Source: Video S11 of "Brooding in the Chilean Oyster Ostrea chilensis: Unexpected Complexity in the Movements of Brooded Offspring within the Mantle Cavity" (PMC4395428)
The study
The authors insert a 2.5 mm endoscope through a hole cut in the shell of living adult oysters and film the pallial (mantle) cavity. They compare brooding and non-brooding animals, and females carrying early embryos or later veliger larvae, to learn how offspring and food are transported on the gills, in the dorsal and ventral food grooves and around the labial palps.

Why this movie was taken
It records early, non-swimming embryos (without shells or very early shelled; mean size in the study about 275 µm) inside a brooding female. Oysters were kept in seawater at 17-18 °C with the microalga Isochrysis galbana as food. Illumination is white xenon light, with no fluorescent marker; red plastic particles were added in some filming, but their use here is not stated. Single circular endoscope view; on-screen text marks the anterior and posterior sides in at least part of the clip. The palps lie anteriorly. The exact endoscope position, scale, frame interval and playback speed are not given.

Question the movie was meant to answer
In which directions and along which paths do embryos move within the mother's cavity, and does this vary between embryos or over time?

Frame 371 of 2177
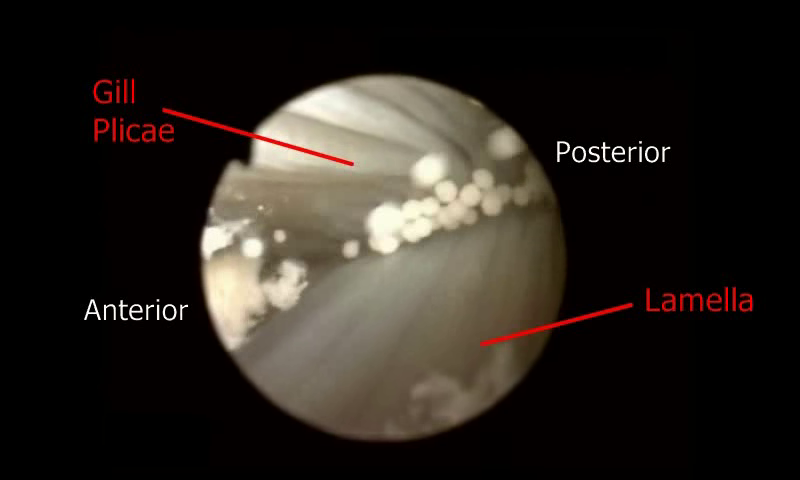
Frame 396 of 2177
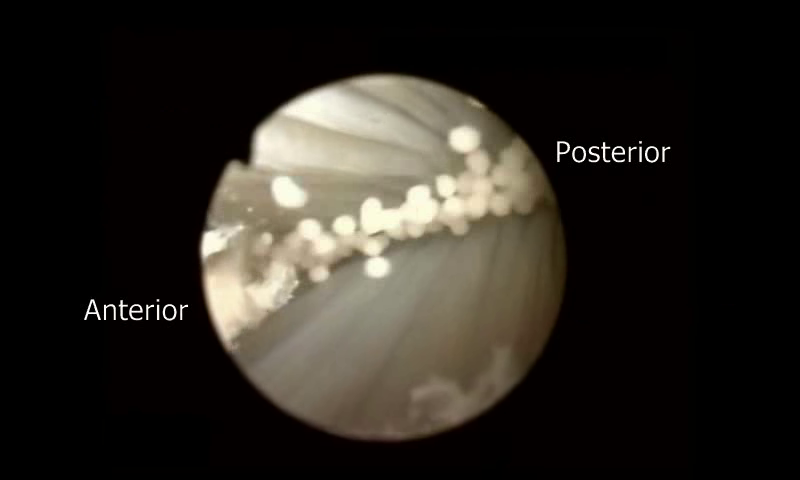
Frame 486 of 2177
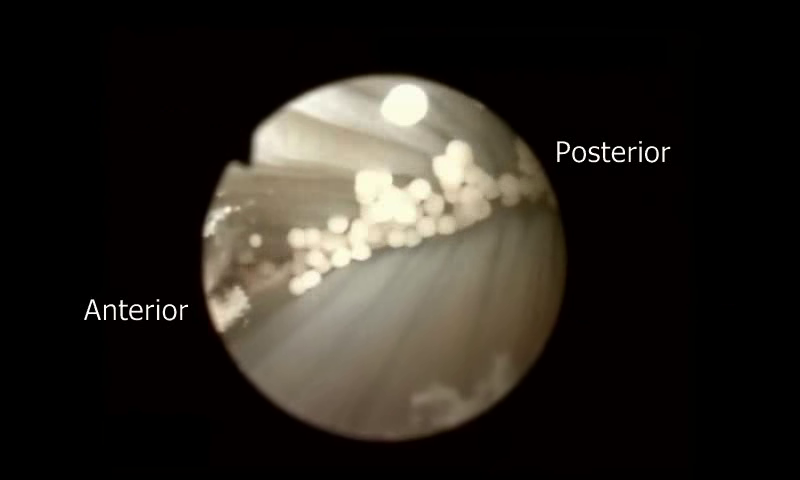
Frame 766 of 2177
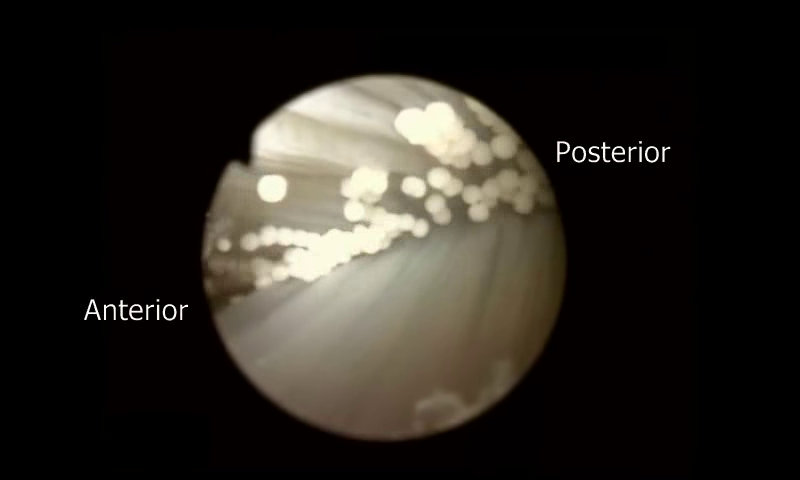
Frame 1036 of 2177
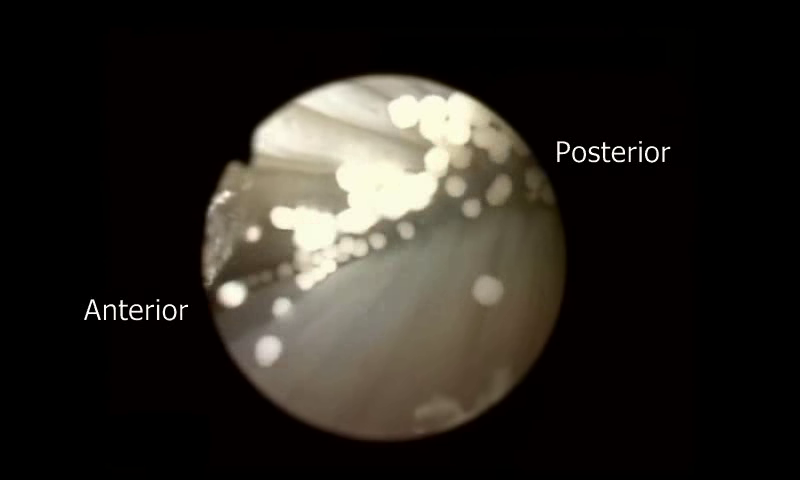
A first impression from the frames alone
One small embryo-like body stays at the palp end almost throughout, and its small excursions may report tissue movement linked to the return bursts. Seen: from about frame 311 nearly every sheet frame shows a single small pale body in almost the same place at the palp end, while dozens of embryos pass it in both directions. It looks faintly pinkish near 995-1036. The notes never follow it. It is not fixed: it lies farther anterior in quieter frames (746-808, 1368, 1803, 2051-2116) and farther posterior or away from the groove in frames around surges (371, 1306, 1761). The fit is imperfect: at 1391-1436 and 1865 return is active and it is only intermediate or anterior. Inference: it may be an embryo or particle stuck by mucus to a palp or gill margin, so its shifts would track that tissue. Tissue movement could then accompany or drive the bursts, although the plicae and lamella look almost still. Red particles were used in some of the filming, so it may not be an embryo.

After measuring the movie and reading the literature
Held embryo shifts with the mother's return current
In one film of one brooding oyster, an embryo-sized body stayed caught beside the palp-end tissue and, in 10 of its 11 clear shifts, lay outward when other embryos were flowing back from the palps and inward when they were not, although several return bursts came without any shift.

What is missing comes first: this is one film of one oyster, no other movie could test it, and cause was not tested. Three of ten return bursts came without any clear shift of the body.

Brooding Chilean oysters carry embryos forward to the palps and at intervals return them by a maternal countercurrent. The paper does not say how that current is made. The first reader noticed a small body that stayed at the palp end and suggested that its shifts report tissue movement tied to the bursts.

The body is real and single. It was followed on every fourth frame from about frame 121 to the end, with eight missed stored frames in which it can still be seen. Others pass in both directions without replacing it. It is embryo-sized and not specially pink; no internal detail is resolved.

It moves over tens of pixels while gill and endoscope edge stay within 0.2 pixel. Tissue more than 20 pixels away moves with it (r=0.64 and 0.33); the plica control does not, though that control is noisy. That the tissue is palp and that mucus holds the body are inferences.

Its position goes with backward embryo flow (r=0.67), not forward flow (0.18). Without the three largest events the values are 0.58 and -0.02. Of six clear outward shifts, five had above-median backward flow; of five inward shifts, all had below-median flow. Taken the other way, four of ten bursts had displacement above 5 pixels and seven above 3, against 19% and 27% of all frames.

Several results weaken it. Bursts near 1217, 1393 and 2045 had almost no displacement. At 1793 backward flow was strong while the body moved inward. The first sixth of the clip also correlates with forward flow, and the last sixth is weak (0.30). An undirected activity score is weaker and equally present below the groove. Position, not outward velocity, is related.

Cause is open. Lag is zero in the directional score. A current dragging a soft edge, an edge pushing embryos, or a slight valve movement would look alike; drag is the likeliest.

S2, S4, S10 and S12 gave no replicate. In the source text and Figures 1, 4, 7, 9 and 11 nothing reports the held body or this timing; the source is the nearest paper opened. Searches found nothing closer. Verdict: observation confirmed; association supported in this clip; driving not shown. Filming palps and valve gape together at full rate would decide.

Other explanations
1. Passive drag: the return flow pushes a flexible edge or tether. Zero lag and posterior-only relation fit; the bursts with little displacement fit less well. The apparent lead at 1749 is not decisive since an embryo already appears at the palp end at 1753. ~50%.
2. Active palp-end movement that pushes or releases embryos. Fits tissue co-motion, the bulging mass at 361-385 and moving palps in S12. 3 of 10 bursts without displacement argue that it is not required for every burst. ~22%.
3. Common cause, e.g. slight valve movement. The viewed gill is static but gape was not filmed. ~20%.
4. Several bodies in turn, whole-view motion, or a crowding artefact. Continuous track, static references, and direction specificity in 5 of 6 clip segments argue against it. The undirected score below the groove warns that near-lens embryos affect that score. ~5%.
5. Red plastic particle: particles are 2-10 µm, no red tint. <1%.

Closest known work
PMC4395428 (the source; opened) is the nearest and the only paper opened. Same: maternal return current, embryos at the palps, palp cleaning movements. New here: a single held body, and the timing of its and the tissue's position relative to return flow, in one clip.
PMC5825078 (endoscopic particle transport in Mulinia and Mytilus; not opened, abstract opening) and PMC9745791 (Laternula anatomy and behaviour; not opened, abstract opening) are more distant. The source's reference 16 (earlier veliger circulation) was not available to read. Six searches cover open PMC titles and abstracts only.

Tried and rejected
First optical-flow script gave no output. Plica optical flow was too noisy to judge stillness, so phase correlation was used. Undirected frame-difference score kept only as support since it is also correlated below the groove; replaced by a directional score with an anterior control. 'Body leads burst' rejected as unresolved: lag 0 in the directional score, 1-2 stored steps in the other. Outward velocity at lag 0 does not go with bursts (r=-0.17; its maximum 0.35 at 6 steps earlier); only position does. Pink colour not supported. S12 as replicate rejected because of the frame jump. My first wording, that the shift happened 'whenever' the current ran, was withdrawn after counting.

